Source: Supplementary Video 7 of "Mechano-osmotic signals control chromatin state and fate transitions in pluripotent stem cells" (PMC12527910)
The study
The authors change the growth factors, squeeze the cells or expose them to osmotic stress, and examine nuclei, chromatin and gene activity in human induced pluripotent stem (hiPS) cells.

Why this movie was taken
To follow CBX2, a component of the gene-repressing complex PRC1, in living cells. One CBX2 allele is tagged with mEGFP at its own locus. The colours are a false-colour intensity scale (dark purple low, yellow-white high); the paper calls the bright nuclear spots CBX2 condensates. Four panels, left to right: Pluri (medium with pluripotency-maintaining growth factors), Basal (medium lacking FGF2 and TGF-β1), Comp (cells compressed from above), Hyper (hypertonic medium, made with sucrose). Single focal plane at the widest point of the nuclei, 63× water objective, 5 min per frame, labelled from "Pre" to "30 min". Bleach corrected and denoised (Noise2Void). Scale bar 10 µm.

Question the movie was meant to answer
Does the distribution of CBX2 in the nucleus differ over time between these four conditions, and if so how?

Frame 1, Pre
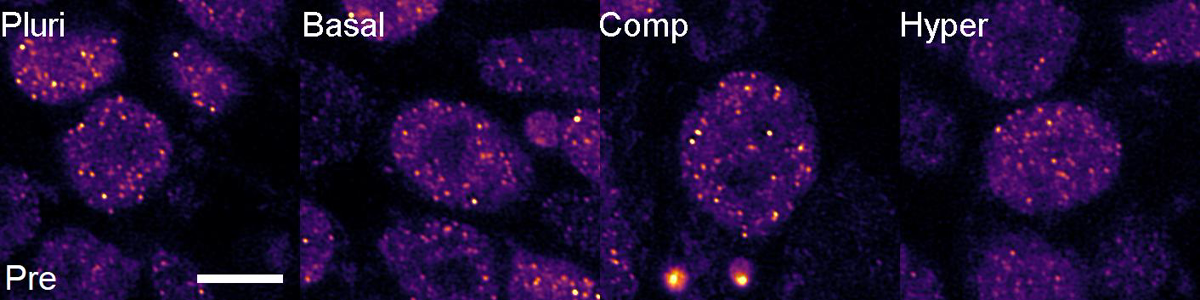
These human pluripotent stem cells keep developmental genes silent but ready for use, partly through Polycomb. PRC2 deposits H3K27me3. The CBX2 chromodomain can read that mark and bring in canonical PRC1, and in other work the charged, disordered region of CBX2 compacts nucleosomes and drives condensation. With one endogenous allele tagged, CBX2-mEGFP reports how the protein divides between a dispersed nucleoplasmic pool and condensates, though not whether target genes are repressed.

Before treatment, CBX2 is in both pools in all four central nuclei: a dim, grainy signal fills each nucleus, and dozens of small, separate condensates sit within it, both in the interior and close to the nuclear edge. Darker interior patches are probably nucleoli, which hold little CBX2. The nuclei are smoothly rounded or oval, roughly 12–20 µm across, with no sign of shrinkage. Neighbouring nuclei differ in brightness, from expression or from where the single plane cuts them, so each nucleus is best compared with itself.

The experiment asks whether losing FGF2/TGF-β1 signalling, squeezing the cell or drawing water out shifts this balance. Hypertonic sucrose should concentrate and crowd the nuclear contents within minutes, whereas responses that need transcription would probably take longer.

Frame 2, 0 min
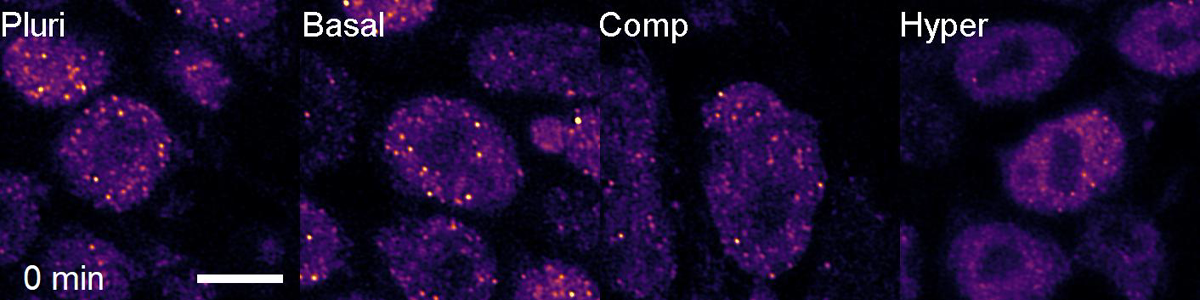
Hypertonic stress moves CBX2 out of condensates and into the dispersed pool by the first post-treatment frame, probably too fast to need new gene expression. The central Hyper nucleus has shrunk by about a fifth in profile area and become angular as water leaves. Its distinct foci fall from about 27 to 7, while the diffuse signal around a sharper dark region, probably a nucleolus, rises slightly. Its neighbours lose nearly all their foci too, so this is not one odd cell. Concentrating a protein might be expected to favour condensation; the loss suggests that rising ionic strength weakens the charge-based contacts of CBX2, as proposed for other chromatin proteins under sucrose [PMC6973338], or that compacted chromatin excludes or releases it. Nuclear outlines stay about as steep as before and nucleoli look crisper, so gross defocus is unlikely, though a small focus change could exaggerate the loss.

Compression has a milder effect: the nucleus elongates and gains an uneven, lobed outline without losing profile area. Its condensates are dimmer rather than clearly fewer, with the strongest down by about a third. They cannot be matched to the earlier set, so flattening may have brought different ones into the plane.

Pluri and Basal nuclei keep their shape and condensates, so removing FGF2/TGF-β1 has no visible immediate effect.

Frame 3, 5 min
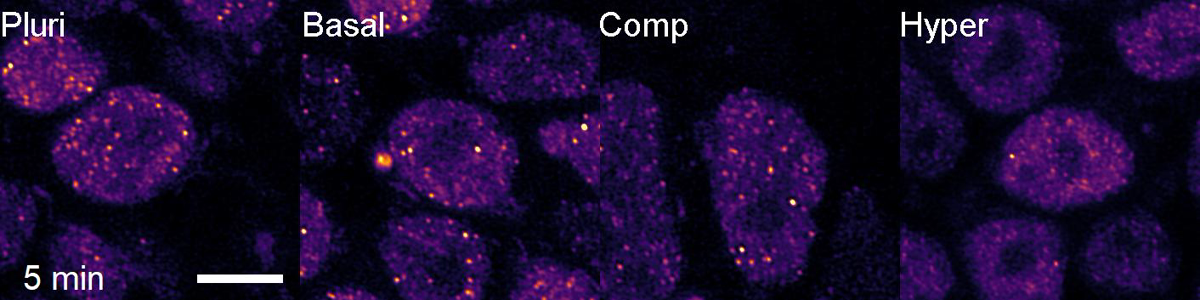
The hyperosmotically stressed nucleus begins to recover some structure, but CBX2 is still mainly dispersed. The central Hyper nucleus loses its angular outline, becomes a smoother oval and regains a little profile area. Faint grains of CBX2 reappear across it, with one brighter spot near its edge, yet only about ten foci stand out, against roughly 27 before treatment. Its neighbours also look rounder and show a few weak foci. The cells may be regaining some water, although in other cells volume recovery from sucrose is usually much slower [PMC6973338]; the chromatin may instead be relaxing after the first collapse. A better-focused plane could also reveal foci missed at 0 min.

The compressed nucleus keeps its elongated shape with a smoother edge. Its condensates are about as numerous as at 0 min, a few are brighter, and more of them match earlier positions than chance would give, so squeezing does not dissolve them wholesale.

Pluri nuclei retain many condensates, though the central nucleus now shows a profile about a quarter larger, so the plane has probably moved and its spots cannot be matched one to one. That is the baseline change against which the slightly sparser bright spots in Basal must be judged; they are not yet a clear response.

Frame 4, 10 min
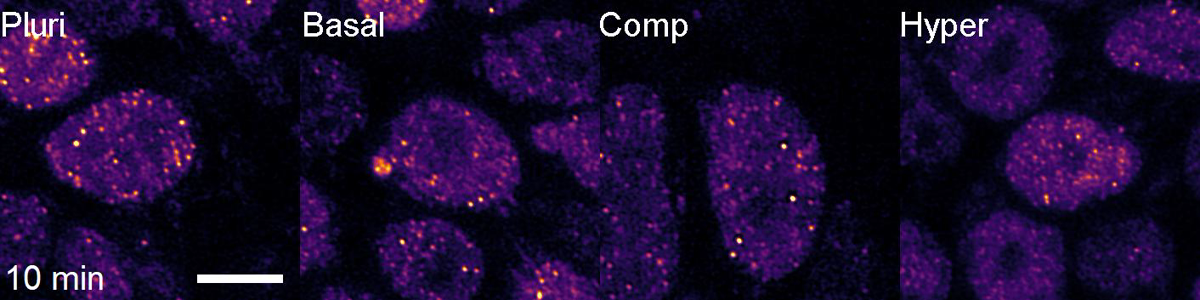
CBX2 now clearly re-forms foci in the central hyperosmotically stressed nucleus: the number that stand out roughly doubles in five minutes, to about 19, and they lie in both halves. The tapered side has a brighter haze between its foci, perhaps where chromatin is denser, but it does not hold more of them. The foci are still weaker than before treatment. The brighter neighbour above also shows several, two of them bright, while the dimmer neighbours keep only weak ones around dark, probably nucleolar, centres, so recovery is partial and varies from cell to cell. The central nucleus does not keep growing, so re-clustering is running ahead of any recovery in size.

The compressed nucleus stays elongated, and its edge is smoother. A few bright condensates persist, two in nearly the same places as five minutes ago, suggesting that these assemblies are anchored to chromatin and withstand sustained squeezing.

Pluri nuclei keep abundant condensates, including a short row near one edge, with the usual rearrangement. In the central Basal nucleus, the distinct foci lie mainly toward the periphery and the interior is dimmer, but a neighbour keeps interior foci, so loss of FGF2/TGF-β1 still has no consistent effect.

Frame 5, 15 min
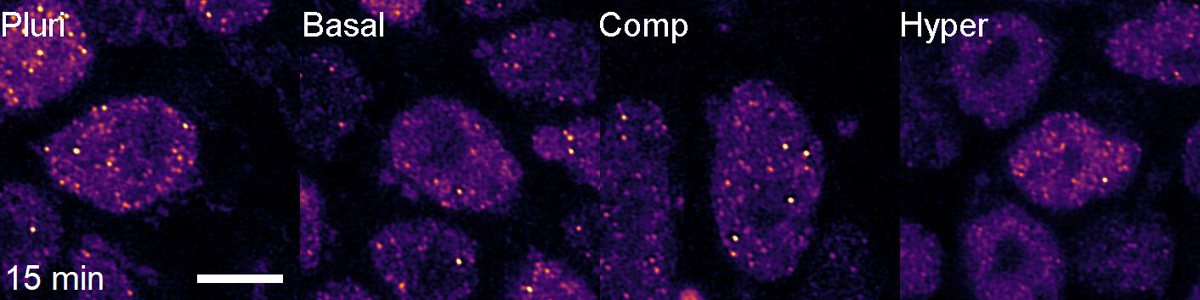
CBX2 holds the ground it has regained in the central hyperosmotically stressed nucleus but gains no more: about as many foci stand out as five minutes ago, in both halves and of similar strength. The nucleus is still tapered and slightly smaller in profile, so re-clustering does not need its original size or shape; ionic adjustment or chromatin rearrangement could contribute. The brighter neighbour gains a few foci, while the dimmer ones show weak foci around dark, probably nucleolar, centres, so recovery remains cell-specific.

The compressed nucleus holds its elongated shape. Bright condensates persist close to their previous positions, joined by another near one of them, which supports chromatin anchoring; the newcomer may have assembled or moved into the plane.

In the Pluri nucleus, two neighbouring bright condensates give way to one slightly elongated spot. They may have fused, or one left the plane. The central Basal nucleus has about half as many strong foci as at 10 min. Its neighbours do not all follow and keep scattered foci, so this may be a shift of plane in one nucleus rather than a response to FGF2/TGF-β1 loss.

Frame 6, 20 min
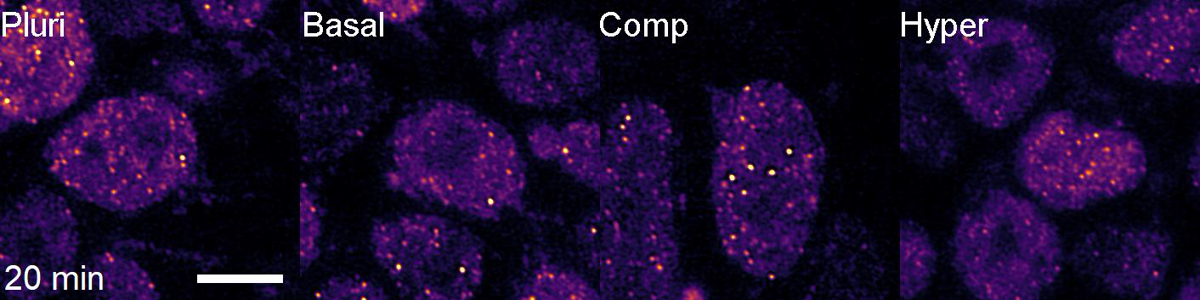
Compressed cells keep CBX2 condensates at stable sites while their brightness changes. The central nucleus now carries a loose band of bright condensates across its middle, and most of these sit where a bright or dimmer spot lay five minutes ago, with little shift of the nucleus. Two formerly faint spots have become bright, one near an edge has dimmed, and the bright one beside the nucleolus is gone. This strengthens the inference of anchoring to chromatin; the exchange of brightness could be CBX2 gain and loss, or small movements into and out of the plane. Many faint condensates remain, so the signal has not collapsed into a few large ones.

In the hyperosmotically stressed cells, the central nucleus broadens at its tapered end and gains a shallow notch, while CBX2 stays in many small, modest foci over a strong dispersed signal. The neighbours above and below now show more foci, so re-clustering may be spreading to other cells, or the plane has moved.

Pluri nuclei lose several of their brightest spots yet keep many dimmer ones, which shows how large the baseline fluctuation is. The central Basal nucleus remains relatively sparse, but a neighbour is richly spotted.

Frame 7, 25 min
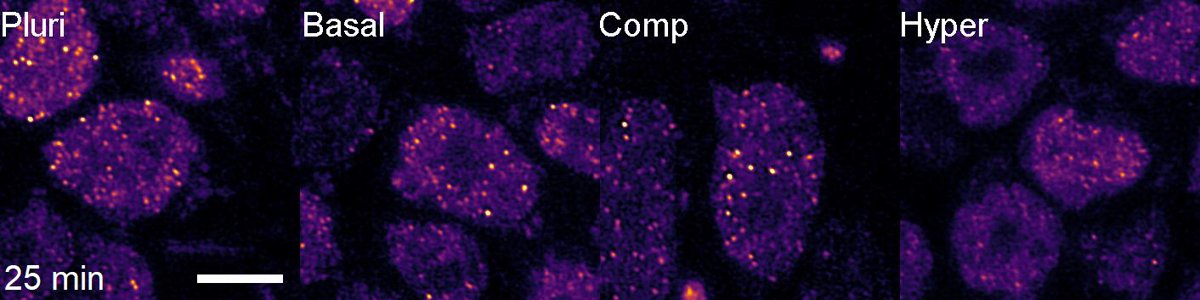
Compressed cells now give better evidence that CBX2 condensates stay tied to chromatin: the band across the central nucleus persists, with its bright members in nearly the same places and others brightening along one edge. Several of these sites can be traced from 15 min, so anchoring looks plausible over at least ten minutes of sustained load.

Basal cells also retain their condensates. The central nucleus appears to shift and turn slightly, carrying a recognisable group of four with it. Three of these are brighter than before, through CBX2 recruitment or better alignment with the plane, and strong foci are again as common as before treatment, so the sparser look at 15–20 min was not a progressive loss. The adjacent nucleus changes from a two-lobed to a rounded profile with many foci, which favours movement through the plane over a shared response to FGF2/TGF-β1 loss. Pluri nuclei remain richly spotted.

In hyperosmotically stressed cells, the central nucleus keeps its notch and tapers again, still small in profile, with modest foci. The neighbour below loses much of its gain and stays mostly diffuse around a dark centre, so my suggestion that re-clustering was spreading is not supported; recovery remains partial and uneven.

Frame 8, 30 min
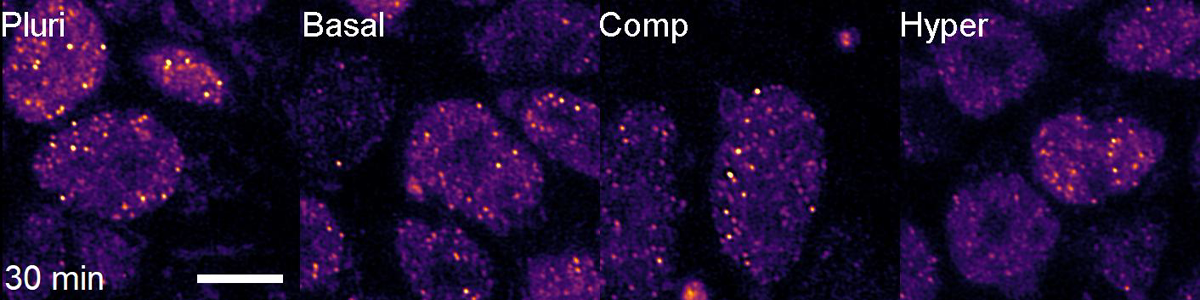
In the hyperosmotically stressed cells, the central nucleus has rebuilt its clearest set of CBX2 condensates since treatment: foci are brighter in both halves of a notched outline, and strong ones are about as common as before treatment. Its profile is still about a fifth smaller than at the start. The stress evidently does not permanently disable CBX2 assembly, and ion adjustment or chromatin rearrangement could underlie the recovery. The neighbours below and above have regained some foci, but mostly weak ones over a diffuse signal, so after 30 minutes recovery remains partial and cell-specific.

In the compressed nucleus, bright condensates now line one side. Most of these were already there five minutes ago, in nearly the same places; what has gone is the other part of the central band, two of its bright members. This supports anchoring for the condensates that stay, while the missing ones dissolved or left the plane. Condensates clearly survive sustained squeezing.

Pluri nuclei again rearrange, with the central one's bright spots now mostly toward the periphery, and Basal nuclei show no sustained loss. Over this series, only hypertonic stress gives a rapid, shared loss of condensates; compression's early dimming was milder.

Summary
In pluripotent stem cells, CBX2, a chromatin-binding part of PRC1, exchanges between a dispersed nucleoplasmic pool and condensates. Before treatment, nuclei in all four conditions hold many small condensates.

Hypertonic stress shifts this balance fastest. By the first post-treatment frame (0 min) the central nucleus has shrunk by about a fifth in profile and its distinct foci fall from about 27 to 7; its neighbours change similarly. Water loss probably acts through ionic strength, crowding or chromatin compaction, since new gene expression would be too slow. Only faint grains return at 5 min, foci clearly re-form at 10 min, then hold steady, and strong ones match their starting number at 30 min. A brighter neighbour also regains foci from 10 min; two dimmer ones regain mostly weak ones.

Compression elongates the nucleus and dims its condensates at 0 min without clearly reducing their number. From 15 to 30 min most keep their places while individual ones brighten, dim or vanish.

Pluri and Basal nuclei rearrange and change shape but keep condensates throughout.

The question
Partly answered. CBX2 distribution differs most clearly in Hyper: rapid, shared loss of condensates at 0 min, then uneven recovery (compare Pre, 0, 10 and 30 min). Comp shows a milder early dimming, then persistent, partly bright condensates. The central Basal nucleus is sparser at 15–20 min but richly spotted again at 25 min, and its neighbours show no common trend, so no effect of FGF2/TGF-β1 loss is established.

One small field per condition, one focal plane and moving nuclei prevent reliable counts. Gross defocus is unlikely to explain the Hyper loss, but a small focus change could exaggerate it. The brightest spots saturate the display, so their growth cannot be judged. Volumetric counts over many cells are needed. The movie does not show whether gene repression changes.

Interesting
First, CBX2 re-clusters unevenly after hypertonic stress. Strong foci return in the brightest nucleus and some in a bright neighbour, while dimmer ones regain mostly weak foci. Recovery may depend on CBX2 concentration. Confidence is low with so few cells; plot recovery against total nuclear CBX2-mEGFP, or titrate CBX2.

Second, the central Hyper nucleus regains strong condensates while still about a fifth smaller in profile and notched. Ion and osmolyte adjustment or chromatin rearrangement, rather than restored size, may permit assembly. Confidence is moderate for the observation, low for the cause. Measure nuclear volume and condensates in 3D, block ion uptake (for example NKCC1), and return cells to isotonic medium.

Third, condensates in the compressed nucleus keep their relative places for 10–15 min although their brightness changes. This fits assemblies held on chromatin that gain and lose CBX2; in other work, light-induced CBX2 puncta had a large immobile fraction [PMC8497513]. In the Hyper nucleus, spot patterns could hardly be matched between frames, but that nucleus also deforms. Confidence is moderate for the stable positions, low for the exchange, which small focal shifts could mimic. Fast z-stacks with a labelled genomic locus, plus FRAP, would separate them.

